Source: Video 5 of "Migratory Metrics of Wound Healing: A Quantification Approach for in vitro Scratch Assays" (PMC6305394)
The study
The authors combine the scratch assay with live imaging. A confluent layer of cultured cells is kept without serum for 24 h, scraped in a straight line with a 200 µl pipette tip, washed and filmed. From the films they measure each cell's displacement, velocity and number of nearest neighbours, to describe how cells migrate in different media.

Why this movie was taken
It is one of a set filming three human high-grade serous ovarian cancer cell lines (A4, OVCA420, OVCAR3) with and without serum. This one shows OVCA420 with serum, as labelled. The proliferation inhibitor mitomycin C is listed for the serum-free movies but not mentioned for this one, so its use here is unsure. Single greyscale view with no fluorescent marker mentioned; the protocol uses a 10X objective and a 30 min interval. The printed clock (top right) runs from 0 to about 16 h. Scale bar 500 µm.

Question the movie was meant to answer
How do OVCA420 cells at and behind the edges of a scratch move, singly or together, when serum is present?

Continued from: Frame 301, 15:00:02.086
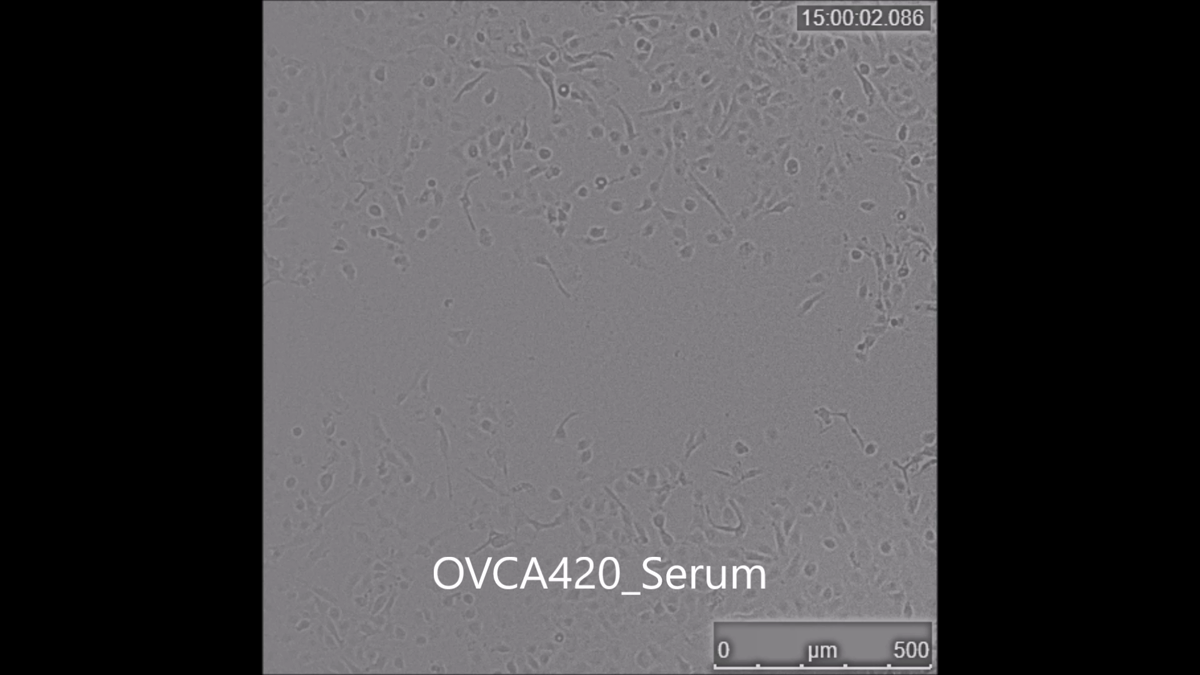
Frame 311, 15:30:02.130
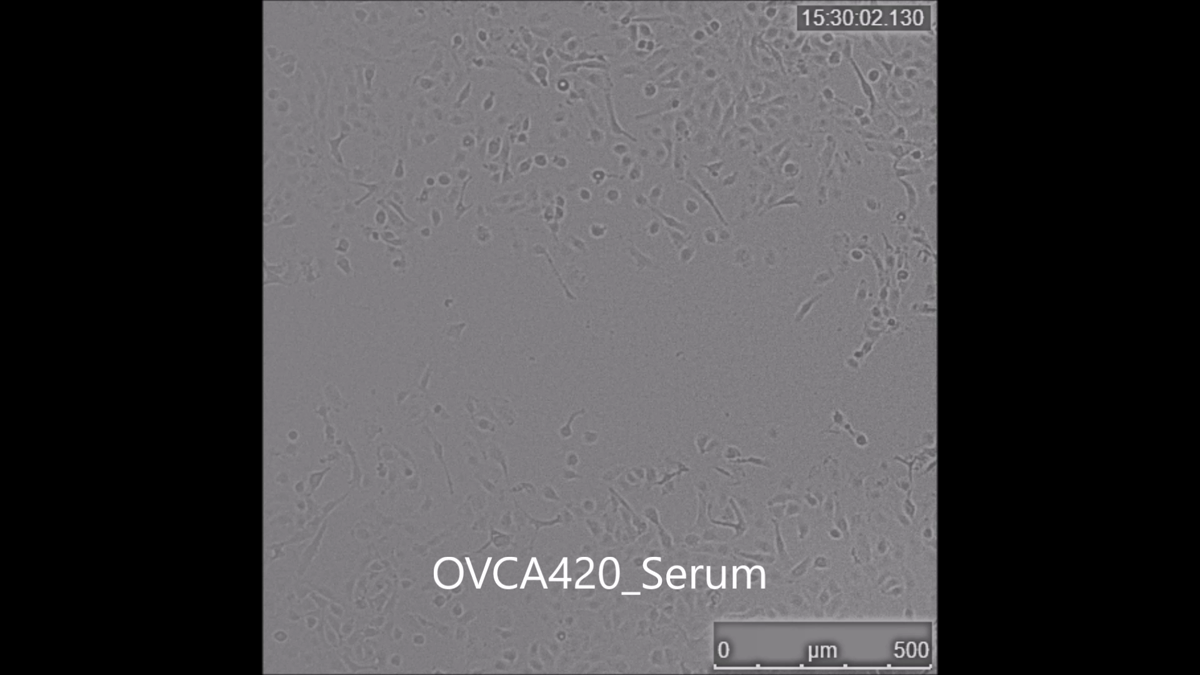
The OVCA420 cells now show a link that may carry force. Along the lower front, the two bodies joined by a long beaded strand close from roughly 130 µm apart to about 75 µm as both ends move inward, and the formerly spread end rounds up. This fits actomyosin shortening a tether between two cells, helped by loss of adhesion at the spread end, but it gathers cells along the wound rather than closing it. Nearby, a branched cell becomes a spindle apparently touching a round neighbour, while a pair farther along separates.

The curved leader has not yet hauled itself up: its body and the tip of its process both shift about 15 µm, so it creeps while keeping the process extended. The solitary leader gains about 15 µm.

Below the refractile cluster, the file advances another 20–25 µm and stays connected, so some group movement persists. The upper sheet's cell out in the gap becomes longer and thinner but still does not translocate, while an elongated edge cell shortens and forks.

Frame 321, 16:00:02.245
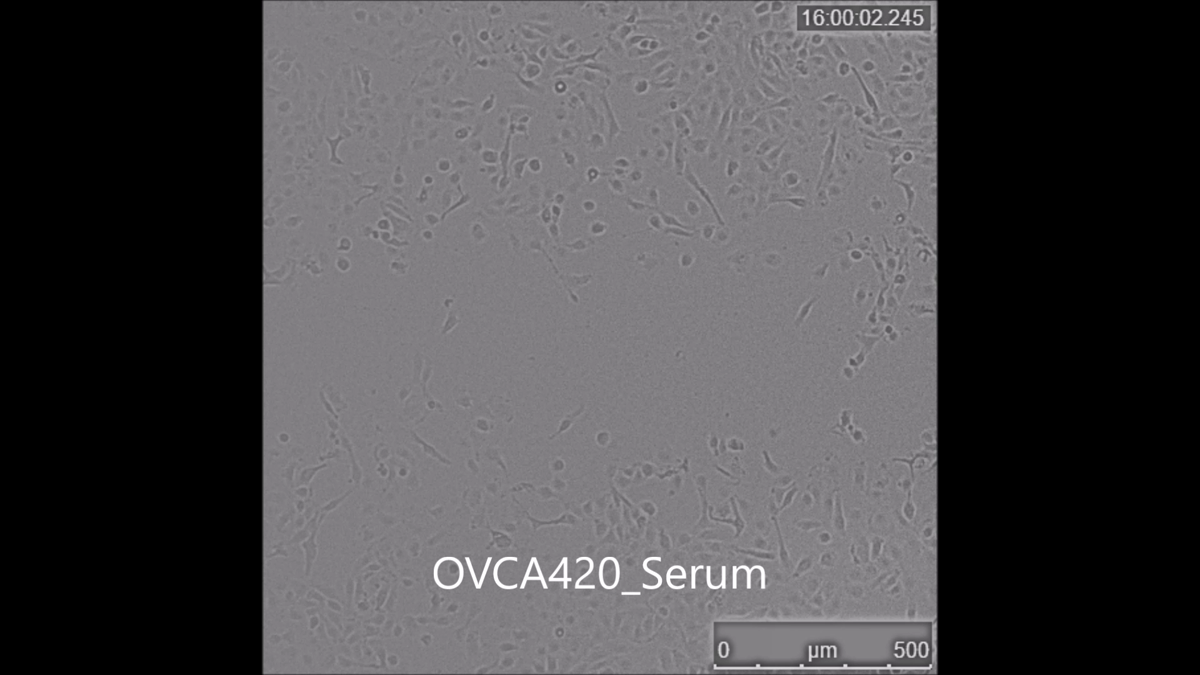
The OVCA420 strand keeps shortening: its two end bodies close from about 75 to 45 µm around a nearly stationary bead, which strengthens the case for internal actomyosin tension. Nearby, the link to a round frontline cell fails. That cell gains roughly 15–20 µm, while a short spindle now points steeply into the gap beside it, probably the former partner turned.

Below the refractile cluster, the file's tip advances another 20–25 µm and a broad, flat cell bridges it to the followers, so this group persists. It now lies only about 90 µm from the linked bodies opposite, and over 300 µm beyond the margin it started from. The lower sheet's solitary leader has gone farther still: another 15 µm puts it about 370 µm past its sheet's original edge, with no neighbour touching it. Elsewhere bare substrate still spans several hundred micrometres.

The curved leader grows a rear process and becomes bipolar, gaining little. The upper sheet's outlying cell swells at its tip, perhaps as cytoplasm moves forward, but its rear holds. At 16 h, these cells migrate mostly singly, with small, often short-lived groups, and the wound remains open.

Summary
OVCA420 cells crawl by extending thin processes, adhering, and pulling up the body and rear; Rac-driven protrusion and actomyosin contraction are inferred, since nothing is labelled. At 0 h, two ragged, loosely packed sheets face bare substrate about 600 µm wide. By 0.5 h edge cells appear to respread, and by 2.5 h the lower sheet sends elongated cells roughly 130 µm ahead, a lead not held at 4.5 h. From 3 to 10 h the mean gap barely narrows while cells change shape, partners and direction, often moving along the wound or back toward the sheet. Some contacts last hours, others under 30 minutes. Most closure comes after 10 h. A solitary leader from the lower sheet ends about 370 µm past its original edge, and a linked file below the refractile cluster ends over 300 µm out, within about 90 µm of the opposite cells. One cell very probably divides at 13–13.5 h. A strand joining two bodies shortens from 15 to 16 h. Overall the open area falls by about a third, and the wound remains open.

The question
With serum, OVCA420 cells in this field move mostly singly or in small groups. Isolated leaders appear by 2.5 h; at 9.5 and 13 h frontline cells stand apart with mixed orientations. The file, visible from about 12.5 h, is the main group advance. Cells behind the edges also elongate and rearrange (4.5, 6.5 and 9.5 h), but neighbouring areas about 85–140 µm apart move with almost no shared direction.

The answer is partial. In the study's serum-free OVCA420 movie, a tightly packed sheet advances as a continuous front, its neighbouring areas move together, and the gap closes by about as much. That layer starts much denser and contains mitomycin C, so the contrast cannot be credited to serum. Thin contacts may be invisible, and many identities are lost between 30-minute frames.

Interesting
1. Density, rather than serum, may set the mode. The study's TGFβ OVCA420 movie, also loosely packed, shows similarly uncoordinated movement, although TGFβ itself may loosen cells. The movie difference is clear; the cause is low confidence. Plate OVCA420 at matched low and full density, each with and without serum, all with or all without mitomycin C.

2. Cells often travel along the wound, one covering about 80 µm between 12 and 13 h. Scrape tracks in the substrate, or cells turning away on contact, could guide them. The movement is clear in a few cells; a population bias is unproven. Track all cells on scratched, insert-made and fibronectin-recoated gaps.

3. A round cell lying in the gap stays fixed for 7 h, is touched by a cell from the refractile cluster near 8 h, then moves about 150 µm into the gap beside that companion, still round. It may have regained adhesion or may be towed or carried, perhaps relevant to clumped ovarian cancer cells in ascites. The movement is sure, the cause open. Film a viability dye, membrane label and paxillin reporter every few minutes.

